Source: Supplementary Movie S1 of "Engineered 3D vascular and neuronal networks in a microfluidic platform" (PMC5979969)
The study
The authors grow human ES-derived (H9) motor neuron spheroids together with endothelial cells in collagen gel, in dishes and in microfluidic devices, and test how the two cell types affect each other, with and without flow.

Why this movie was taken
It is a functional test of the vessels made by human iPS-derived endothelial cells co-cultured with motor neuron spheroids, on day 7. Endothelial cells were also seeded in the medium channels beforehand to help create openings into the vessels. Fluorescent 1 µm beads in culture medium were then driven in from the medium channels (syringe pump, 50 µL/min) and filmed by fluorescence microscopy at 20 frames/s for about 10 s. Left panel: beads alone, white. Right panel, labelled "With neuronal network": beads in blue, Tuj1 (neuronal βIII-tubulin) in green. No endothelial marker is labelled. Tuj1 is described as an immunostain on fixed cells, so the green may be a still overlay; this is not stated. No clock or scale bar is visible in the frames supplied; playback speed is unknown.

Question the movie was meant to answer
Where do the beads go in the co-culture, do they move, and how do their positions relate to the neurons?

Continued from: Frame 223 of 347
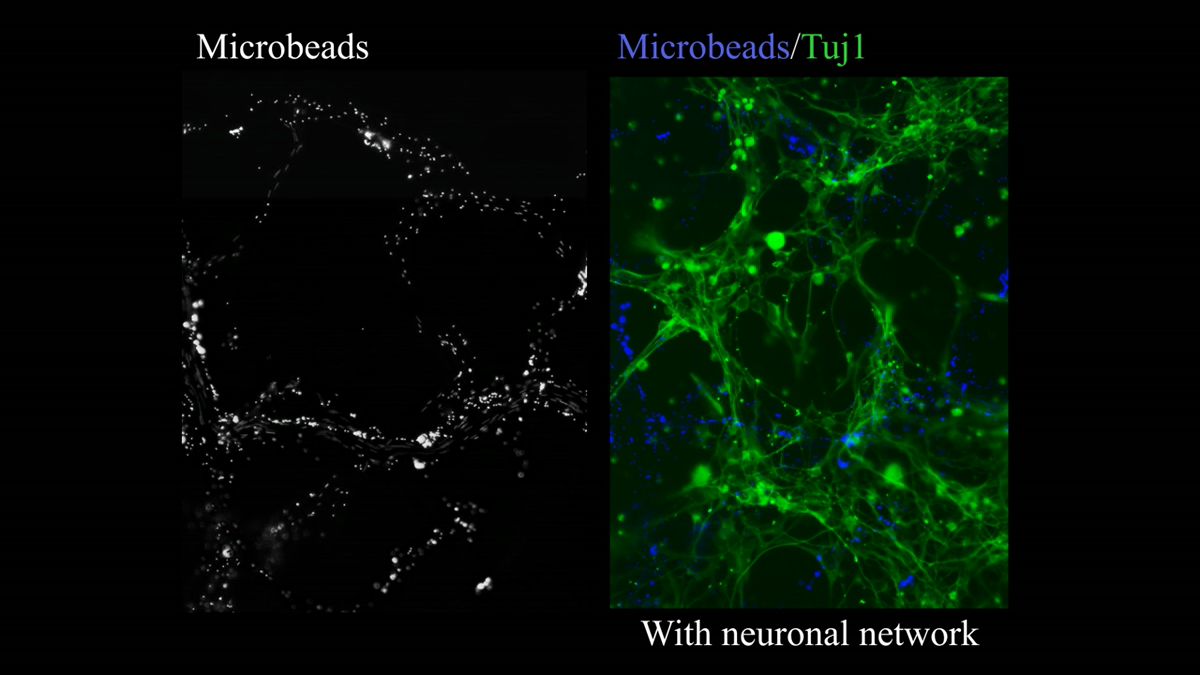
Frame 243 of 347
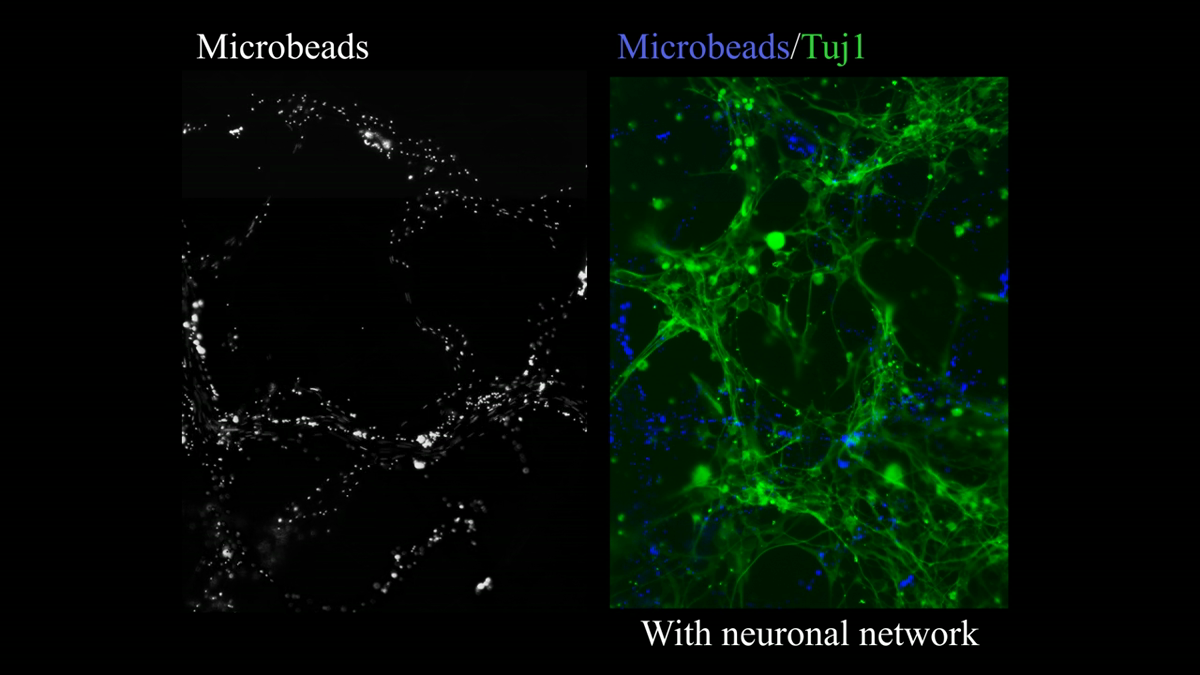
The left feeder again delivers into the upper vessel. The long streaks near its upper end at the last note have given way to a loose group of round beads inside that vessel, as expected when fluid leaves a narrow endothelial tube for a wider, slower lumen. More streaks follow lower down, so this connection is well supported.

The thin link repeats the same transition. Its pair races through the constriction and rounds up above it, leaving a short gap before a new train enters. This time beads stretch while still in the curved approach below the narrowest part. That may be a brief flow increase or beads moving into mid-lumen; there are too few to decide.

The lower branch has refilled from its blurred source into an almost continuous line reaching the trunk crossing. Streaks still pass along the trunk's small loop, supporting a bypass. Large wall-side clumps stay fixed, and Tuj1 is unchanged.

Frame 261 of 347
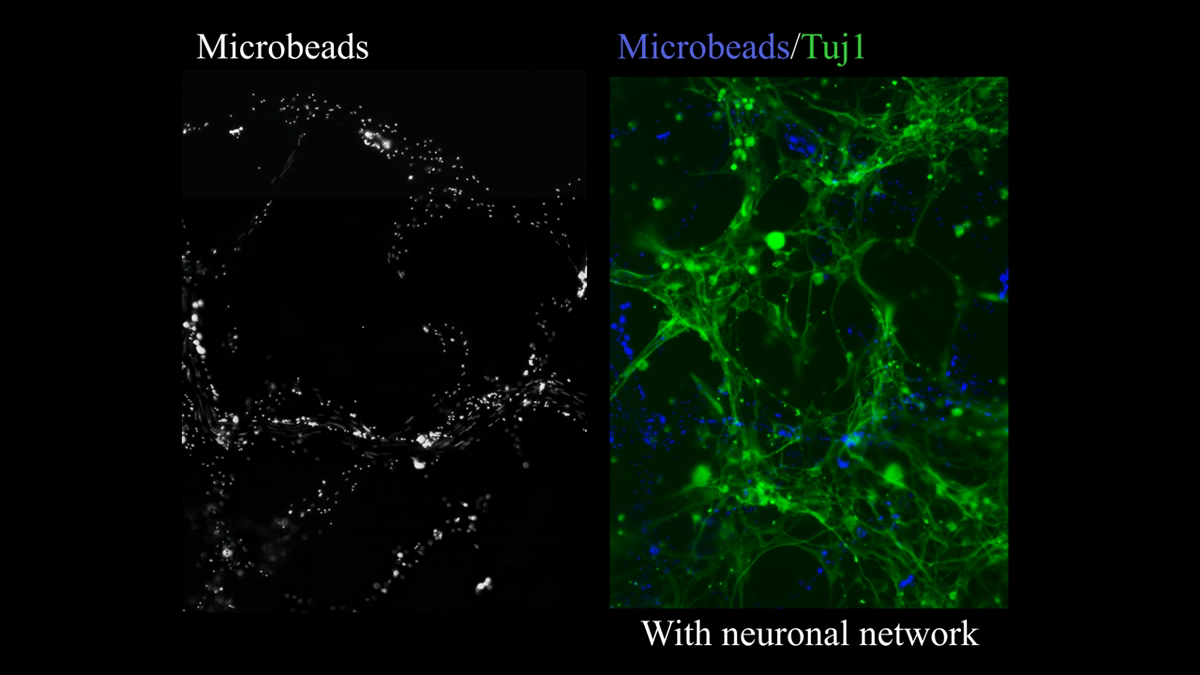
The thin link clears its train again, and its supply of beads is now thinning. The last pair stretches into long streaks in the constriction, then shortens and slows as it nears the wider upper vessel, leaving the narrow stretch empty. Behind it, the next beads only edge round the curved approach, with few following from the base. Because beads at the same place sped through earlier, this could mean slower flow or a slow lane near the wall; a blockage cannot be excluded until they enter.

The pump drive itself has not failed, since the left feeder sends another streaked train right up to the upper vessel's underside. The trunk also carries long streaks round its left-hand bend, past bead clumps still fixed at the wall. A bead again streaks down the upper vessel's right-hand arm toward the bright clump, supporting that outlet.

The lower-right vessel still creeps toward the trunk, but a tight bead pair now heads the other way down a thin spur, toward the bright clump that has stayed fixed there. That clump therefore probably marks a narrow, very slow side path. Tuj1 is unchanged.

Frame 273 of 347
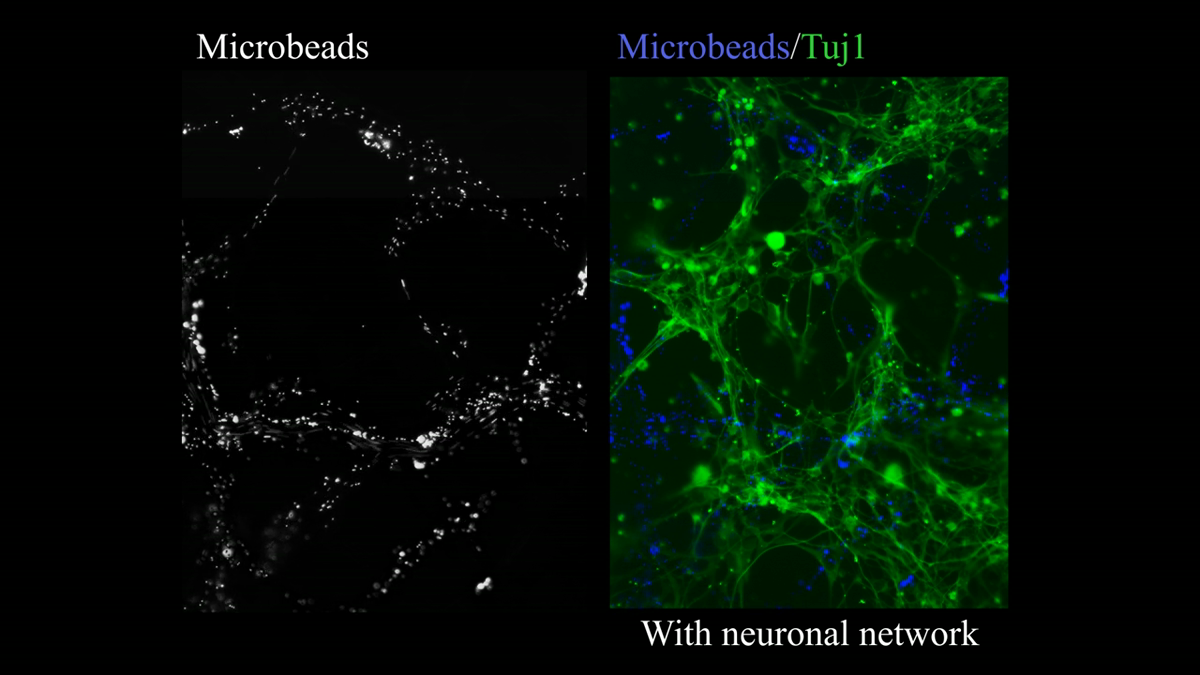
The thin link is open: the bead held at the end of the curved approach at the last note now goes through, so the blockage I left open is ruled out. It first edges forward, stretches as it enters the constriction, then crosses the empty stretch as a long streak with a fainter partner trailing. The slow approach was therefore probably just the wider or near-wall part of the same endothelial tube. The beads ahead keep climbing slowly toward the upper vessel, and those behind still only inch forward, so speed follows position in the tube rather than the pump.

The left feeder passes its train on, with a new line of beads rising behind it. The lower branch is thinning near the trunk again, while oblique streaks beyond the crossing still head for the link's base. Wall-side clumps stay fixed, the gel stays nearly bead-free, and Tuj1 is unchanged.

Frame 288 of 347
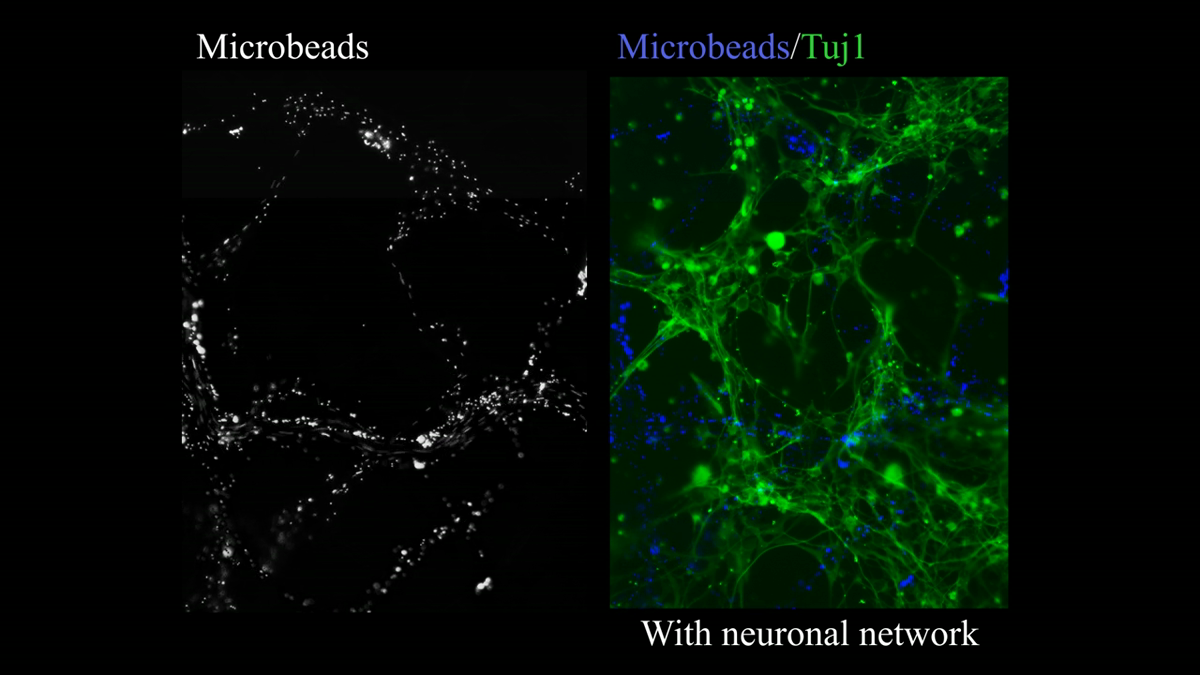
The lower branch and the thin link now look coupled, as expected if one tube supplies the other. After the branch thinned near the trunk, the oblique streaks beyond the crossing become sparse in turn, while those already past it slow, round up and file around the link's curved approach. This delayed gap favours the branch feeding the link past the trunk, although the trunk may still contribute beads. The link's supply, which I described as thinning earlier, has recovered for now.

In the constriction, the bright bead slows and rounds up behind those entering the upper vessel. Several fainter beads follow from the approach, stretching into a loose single-file train, so the endothelial lumen carries repeated groups without clogging.

Another streaked group climbs the lower branch toward the trunk, and streaks continue up the left feeder. Wall-side clumps stay fixed, the gel remains nearly bead-free, and Tuj1 is unchanged.

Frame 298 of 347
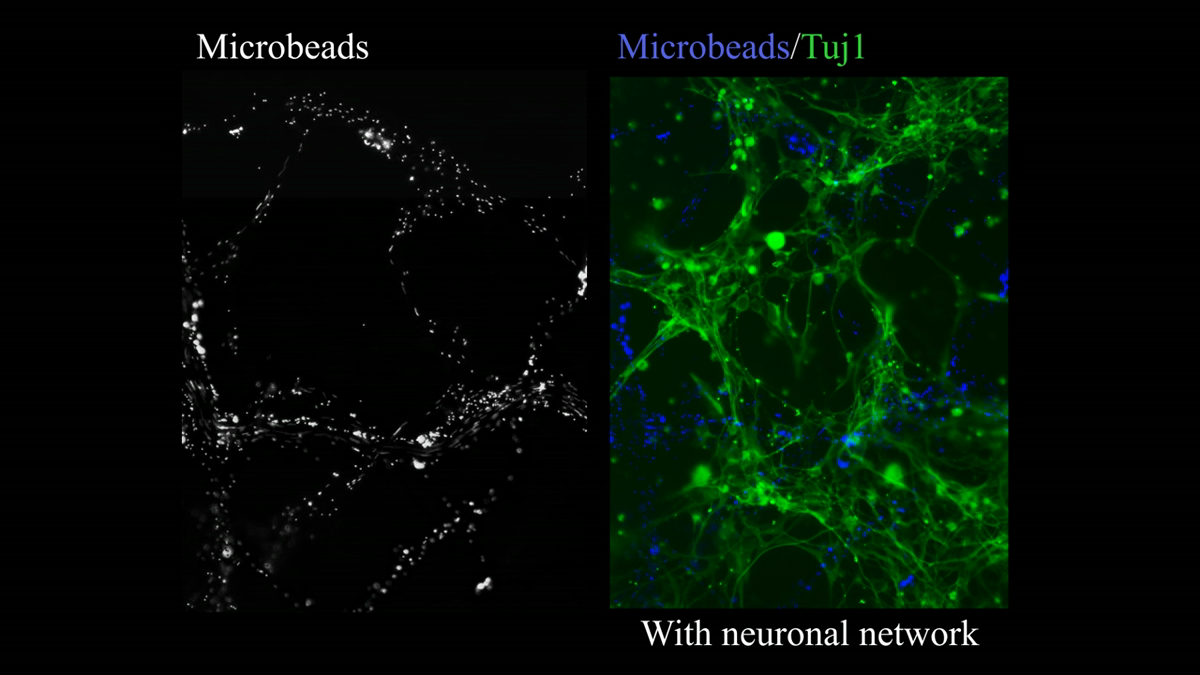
The lower branch again behaves as a separate endothelial tube passing over or under the trunk, now with a second bright bead or bead pair. It creeps up the branch, stretches as it reaches the trunk, cuts obliquely through the trunk's band and emerges as a streak on the far side, heading for the base of the thin link. Trunk flow does not sweep it along, so a shared lumen is unlikely.

The trunk itself keeps its direction: bright streaks run down its left-hand limb, round the bend and into the horizontal stretch, at an angle to the crossing bead's path.

In the link, the loose train keeps climbing. Its leaders shorten and slow at the top of the constriction, while the bead waiting at the approach edges forward, then stretches as it enters. Side-by-side streaks rise up the left feeder toward the upper vessel, so its lumen is wider than one bead. In the lower right, the bead pair creeps farther down the spur toward its clump. Wall-side clumps and Tuj1 are unchanged.

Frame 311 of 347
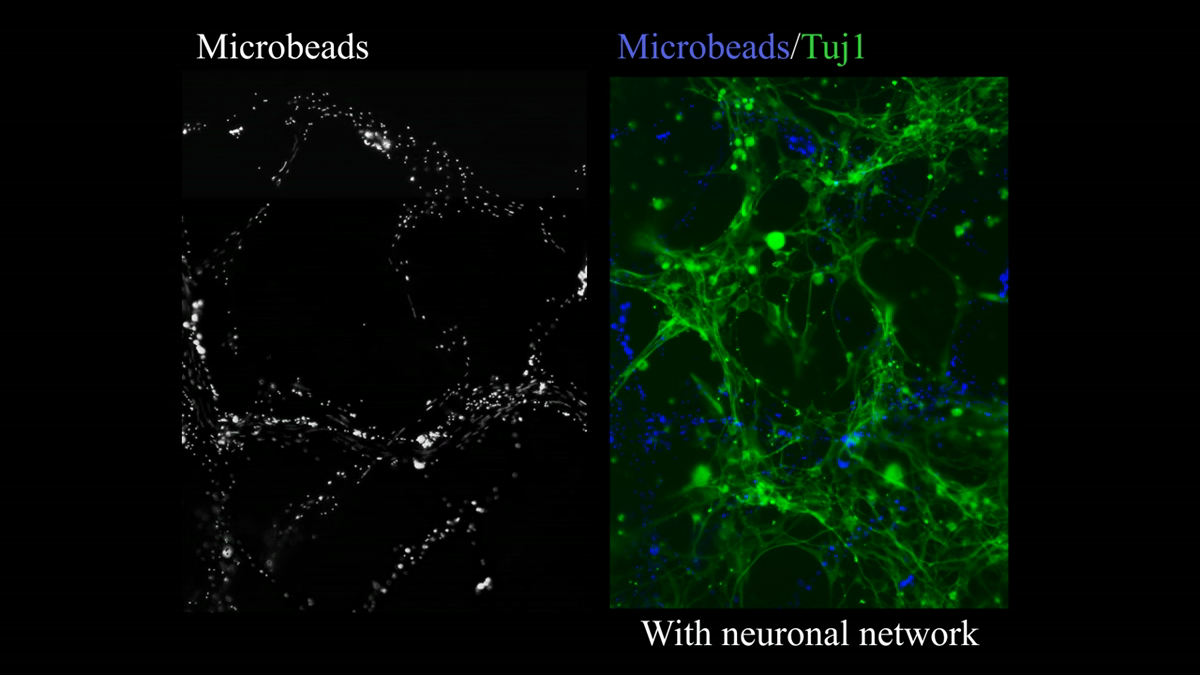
The thin link sorts beads as they enter its constriction. Two beads wait almost side by side at the end of the curved approach; then one shoots into the empty narrow stretch as a long streak while its partner barely moves. Since pump pressure drives both, the partner is probably in slower fluid near the endothelium, or takes its turn because the lumen admits about one bead at a time. The bead ahead of them climbs in shrinking steps and rounds up toward the upper vessel, as earlier ones did. New beads from the base keep filing into the approach, so this tube stays open and supplied.

In the left feeder, a group of side-by-side streaks climbs to the upper vessel's underside, and beads continue to extend down that vessel's right-hand arm, still the likely outlet. A bright group passes the trunk crossing toward the link; the oblique streaks behind it are fainter but do not stop, so the branch keeps supplying. Wall-side clumps stay fixed, the gel stays nearly bead-free, and Tuj1 is unchanged.

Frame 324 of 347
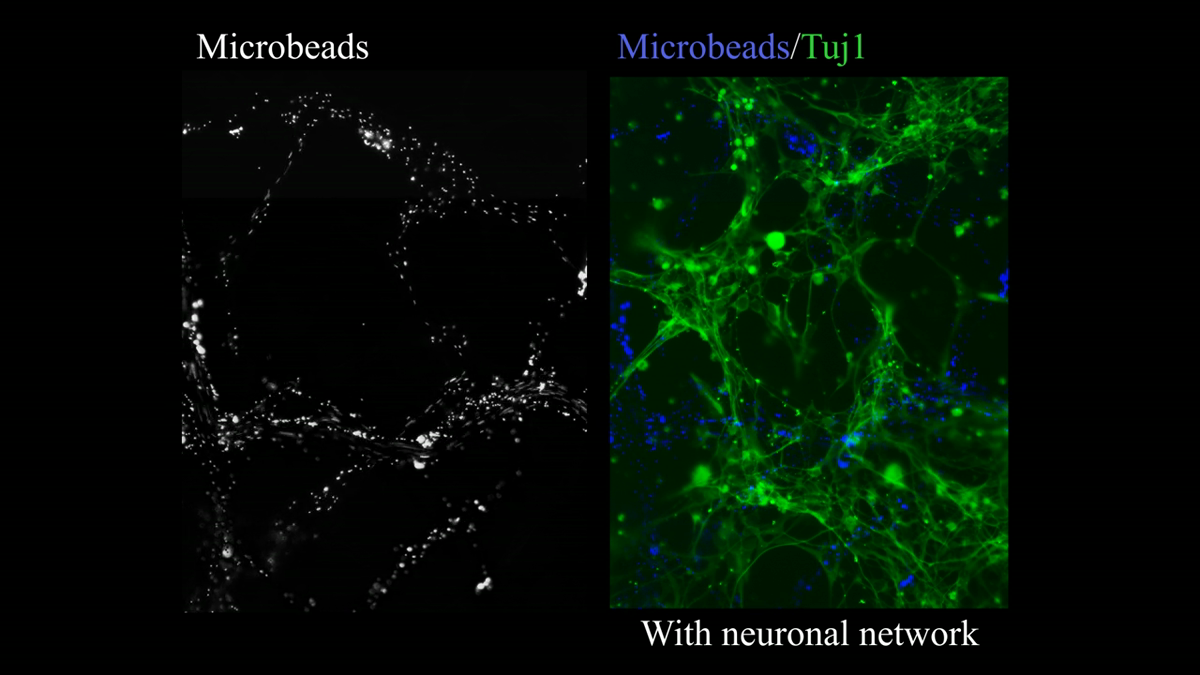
The lower branch keeps supplying the thin link. The streaked group near the trunk has largely left the end of the branch. Beyond the crossing, oblique streaks lengthen into a dense line reaching the crowded base of the link. This order fits a separate tube passing the trunk and feeding the link, although individual beads cannot all be matched across it.

In the link, the bead that had hung back beside its partner now enters the constriction in turn, stretching as it goes. It was therefore delayed, not stuck to the endothelium, which fits a slow near-wall position or single-file entry. Both beads then climb more slowly in spaced file, while another leaves the curved approach behind them.

The left feeder carries a thinner train of streaks up to the upper vessel, and a streak in that vessel's right-hand arm again points toward the bright clump, still the likely outlet. Wall-side clumps and Tuj1 are unchanged.

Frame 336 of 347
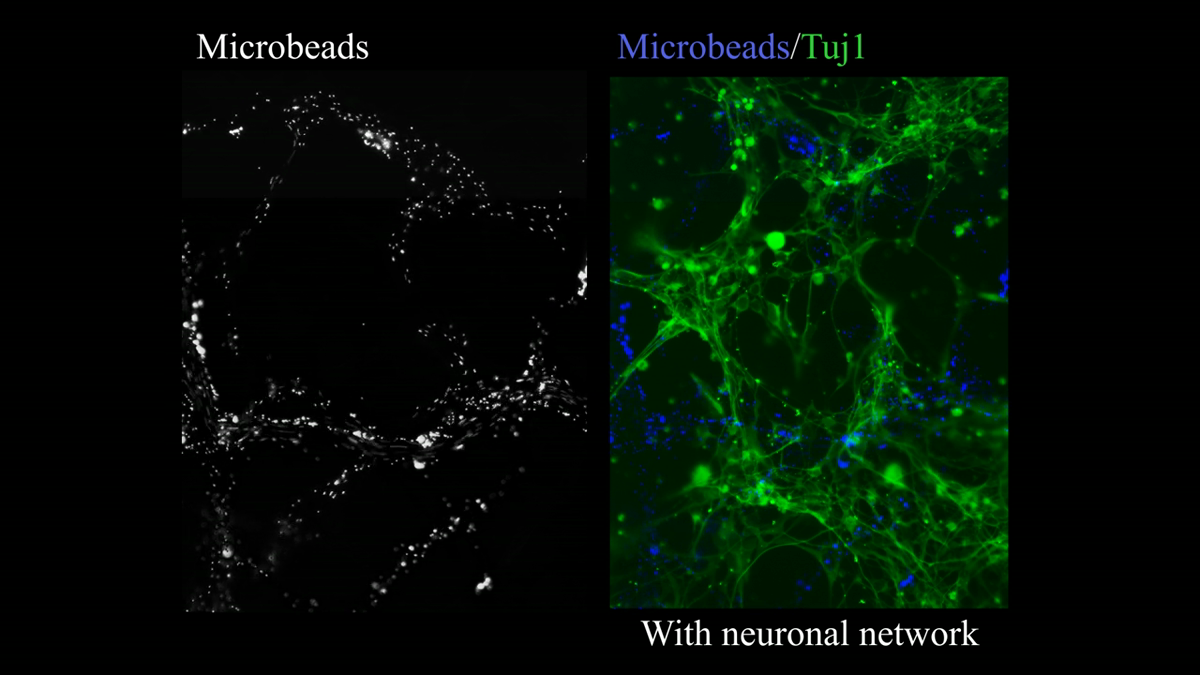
The thin link again empties its constriction while its next supply waits at the inlet, so gaps in this tube come from how beads arrive, not from the endothelium closing. The last bead of the previous train crosses the narrow stretch as a long streak, then shortens and slows behind the beads nearing the upper vessel. The first bead at the end of the curved approach only inches forward and has not yet entered.

Farther back, the dense oblique group beyond the trunk crossing rounds up and files into the curved approach, leaving sparser streaks behind it. The lower branch's next bright group is still creeping up. This favours the branch feeding the link, although a trunk contribution remains possible.

In the lower right, the bead pair on the spur reaches the bright clump and stops looking separate from it. Fluid therefore still seeps that way, and the clump probably sits where beads are caught in a narrow or nearly closed tube.

The left feeder still delivers a sparse train to the upper vessel, and the trunk stays perfused past fixed wall-side clumps. The gel remains nearly bead-free, so no obvious leak appears. Tuj1 is unchanged, so the movie shows neurite position but no neuronal response.

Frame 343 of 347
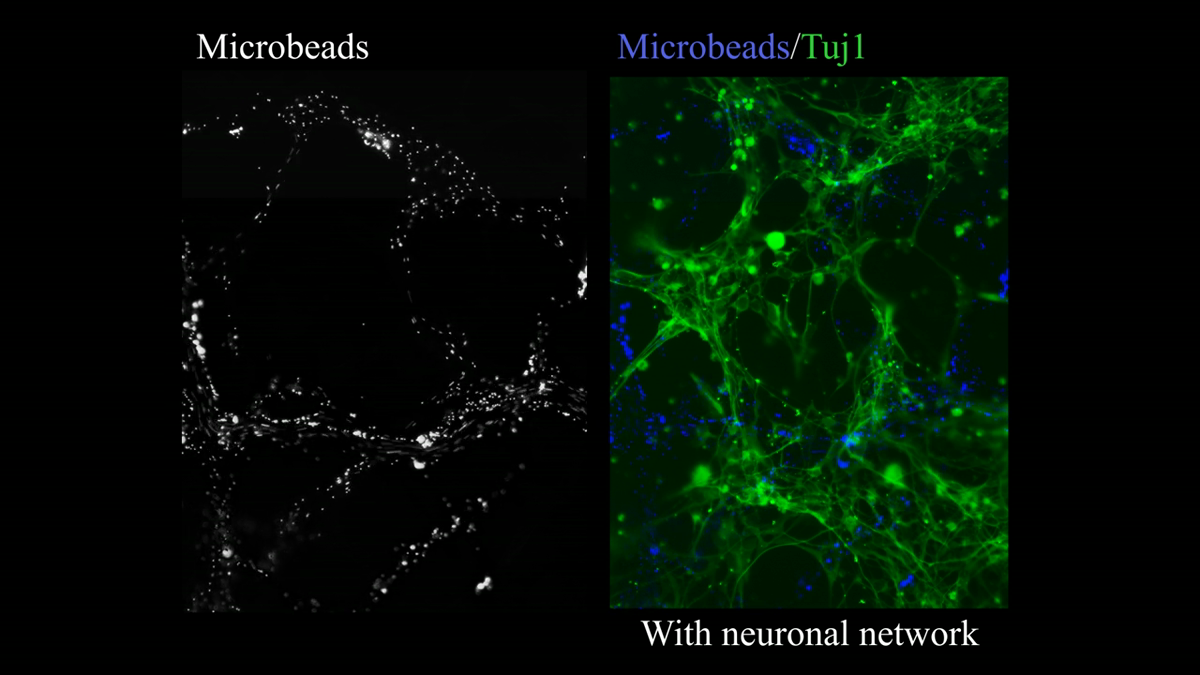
The thin link refills on its own, confirming that its emptying at the last note was a gap in bead arrival rather than closure. The bead waiting at the end of the curved approach edges forward, stretches as it enters the constriction, then crosses the empty stretch as a faint streak, with a close pair streaking in behind it. Meanwhile, the two beads ahead only creep toward the upper vessel. This repeated pattern of fast and slow positions points to a fixed endothelial geometry under steady pressure.

The lower branch moves its next group up slowly, and beads stretch again as they reach the trunk. Only sparse oblique streaks appear beyond the crossing so far, so this group has not clearly reached the link's base.

The left feeder sends a fresh streaked train toward the upper vessel. Wall-side clumps stay fixed and the gel stays nearly bead-free. Tuj1 is unchanged, so perfused tubes and neurites are shown coexisting, not interacting.

